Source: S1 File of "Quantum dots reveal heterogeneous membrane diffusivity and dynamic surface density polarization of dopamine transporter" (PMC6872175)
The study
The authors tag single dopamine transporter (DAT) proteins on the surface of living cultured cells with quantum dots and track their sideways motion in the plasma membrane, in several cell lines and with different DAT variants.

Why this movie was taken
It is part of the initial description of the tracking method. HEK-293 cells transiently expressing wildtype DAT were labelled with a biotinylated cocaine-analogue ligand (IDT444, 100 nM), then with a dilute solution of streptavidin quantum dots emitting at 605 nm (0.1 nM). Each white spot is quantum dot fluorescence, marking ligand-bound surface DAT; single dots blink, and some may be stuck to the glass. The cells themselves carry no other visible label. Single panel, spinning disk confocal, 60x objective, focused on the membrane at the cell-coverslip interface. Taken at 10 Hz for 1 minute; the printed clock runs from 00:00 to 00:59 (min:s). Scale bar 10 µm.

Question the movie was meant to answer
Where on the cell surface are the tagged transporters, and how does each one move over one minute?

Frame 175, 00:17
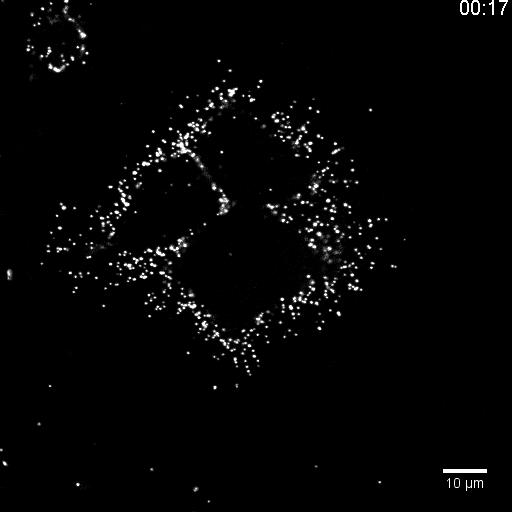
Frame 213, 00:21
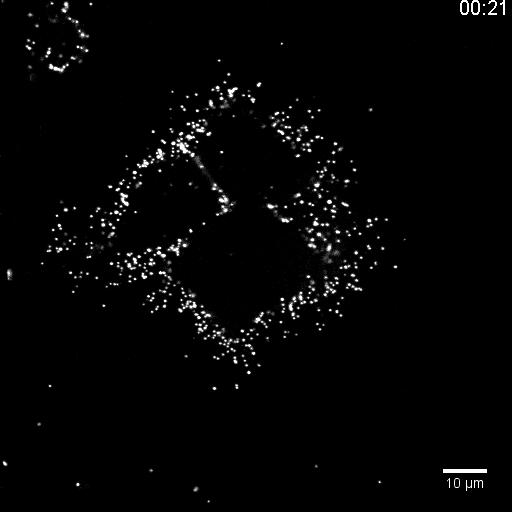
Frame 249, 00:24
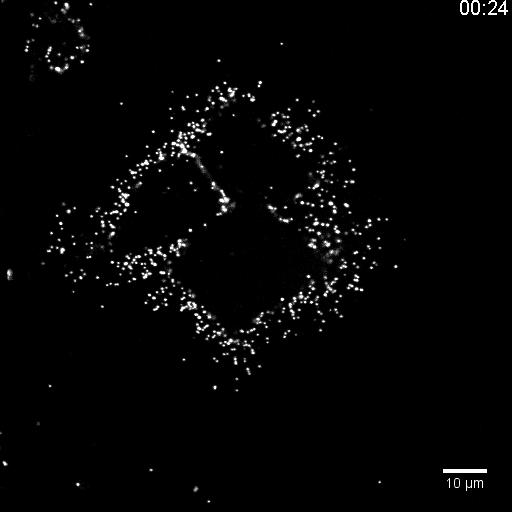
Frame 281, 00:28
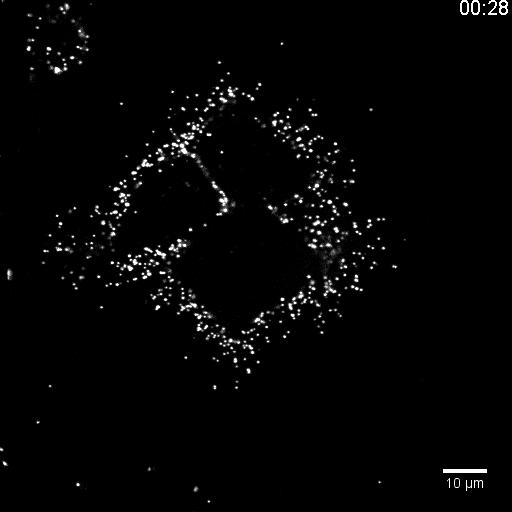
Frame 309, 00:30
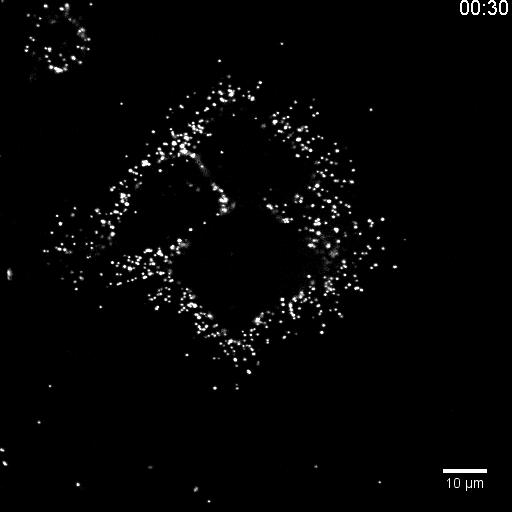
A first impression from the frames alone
Two tagged DATs on one line separate and return far faster than the population's mobility predicts. Seen in the frames (tracked in notes 7-9): a close pair opens along one axis to about 2.6 µm in roughly 2 s, from a spacing near 0.8 µm, with the two dots moving in opposite directions. It closes again by 00:30. Inference: with the summary's apparent diffusion coefficient of about 0.02 µm²/s for each dot, the expected one-dimensional change in spacing over 2 s is about 0.4 µm, so a change near 1.8 µm is several times larger. Either DAT on these processes is much more mobile than DAT on the flat margin, or the dots switch between slow and fast states. The process itself could also bend, stretch or carry membrane flow. A single population coefficient would hide such a class. The event was picked because it stood out, so the excess needs testing against all tracks.

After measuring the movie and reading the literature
Paired transporters separate by ordinary diffusion
Two tagged dopamine transporters on one thin cell process do move apart by about 1.9 µm in two seconds, but 11 other pairs in the same movie do as much, and ordinary one-dimensional random motion, with no special mechanism, is enough to account for it.

First, what could not be tested. The membrane of this cell is unlabelled, so local stretching of the process is not excluded, and motion on processes could not be compared with motion on marked flat margin. The tests for state switching had modest power (0.39-0.83), and a hidden Markov test missed its simulated control.

The event is real. On the thin line below the lower cell, two quantum-dot-tagged transporters go from 0.77 µm apart at frame 225 to 2.61 µm at frame 245, then back to 0.95 µm by frame 308. Two spots are resolved throughout the opening and no third dot is near.

The claim of an exceptional speed is not supported. It compared motion along a line with a two-dimensional average, which roughly halves the mobility of a dot that hardly moves sideways. Over 1,595 track segments the median two-dimensional coefficient was 0.022 µm²/s; among 813 elongated segments the along-axis median was 0.042. Elongated segments are chosen by their motion, so they favour fast dots. The pair, at 0.096 and 0.059, is at the 94th and 75th percentiles.

The reader's refutation test was whether such excursions occur at the expected rate. They do: 12 of 196 same-line pairs, this one included, change spacing at least as much in two seconds, at 12 separate places; with crowded pairs removed, 9 of 124. Simulated independent walkers give 8.9%. Leaving the event out when estimating D, 42-60% of simulated one-minute recordings contain such a change, though only 5-10% of windows as short as the pair's shared track. The dots' step size did not rise during the opening.

Evidence the other way is limited. Successive steps of the two dots correlate at 0.26 and 0.29, above the elongated-track median of 0.05; exposure blur predicts about 0.25 for fast dots, but a brief drift could contribute. Earlier in the movie the two dots' displacements correlated at 0.58 in a small sample with merging dots; in the event they did not.

In S4, 1 of 7 same-line pairs shows a comparable change; S2 has no qualifying pairs.

The source paper already reports greater mobility on filopodia than at the edge (Table 1), bidirectional movement there and a highly mobile fraction in protrusions. The tubular-membrane bias is published too (PMC3183067). What is left is a clear but ordinary example.

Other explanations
(a) Switching between slow and fast states, about 6%. Not excluded. The variance test finds none (p 0.09-0.46 over four tracks) but its power is 0.39-0.83. The HMM/BIC test prefers one state for all four tracks but missed its single simulated switching control, so it carries no weight. Steps are compatible with Gaussian (Shapiro p 0.32-0.87) and step size does not rise in the event. Track 1152, later on the same line, came closest to switching (p 0.086).
(b) The process bends, stretches or carries membrane flow, about 5%. Not directly testable: no membrane label here. Against: opposite directions; step correlation -0.07 in frames 209-310, median 0.00 over 196 pairs at lag 5; brighter spots higher on the line stay put. Opposed movement could in principle be local stretching. One measurement goes the other way: lag-5 correlation 0.58 in frames 1-209 (31 overlapping samples, dots merging), as a moving process might give. The GFP outline in S2 and S4 does not drift (0-0.05 px), but those are other cells.
(c) Identity swap or blinking, under 1% for the opening. Swaps may add to the other pairs: 3 of the 12 large ones are crowded.
(d) Faster class on processes than at the edge: published as a median difference (Table 1); the pair lies within the spread of elongated tracks.
(e) Pair repulsion, about 1%: step correlation near zero.

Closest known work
PMC6872175 (opened; source), the nearest: reports faster DAT diffusion on filopodia than at the edge and bidirectional motion there. Left as new: only the pair-spacing count, which agrees with ordinary diffusion.
PMC3183067 (opened, passages): 2D tracking on tubular membranes underestimates D by 25-50% and along-axis steps give the right value; related to the bias that inflated this finding, shown for a lipid and GFP-GPI.
PMC12921695 (opened, passages): two-colour quantum-dot tracking of DAT and D2S in HEK-293 with state modelling; concerns DAT-D2S colocalization, not same-line DAT pairs.
PMC5511133 (opened, passages): DAT enriched in filopodia; the passages found give no single-molecule diffusion.
PMC2518865 (search listing only, not opened): directed movement of virus on filopodia, in contrast to this case.

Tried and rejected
HMM/BIC for two states: no weight, because it missed its simulated control. Top/bottom-ordered pair D over frames 1-420 and 310-420: unreliable (upper-dot D 0.14 and 0.36), with swapped order and up to three detections in the box; track-based values used instead. Lag-5 correlation of 0.58 in frames 1-209: reported under rival (b), not reproduced in the event window (-0.05). Sharp cutoff at y = 392, a compression-block edge: block noise is visible, but bright pixels sit just above it and the upper dot alone moved 0.90 µm well away from it. First S2/S4 run failed for memory and was redone.

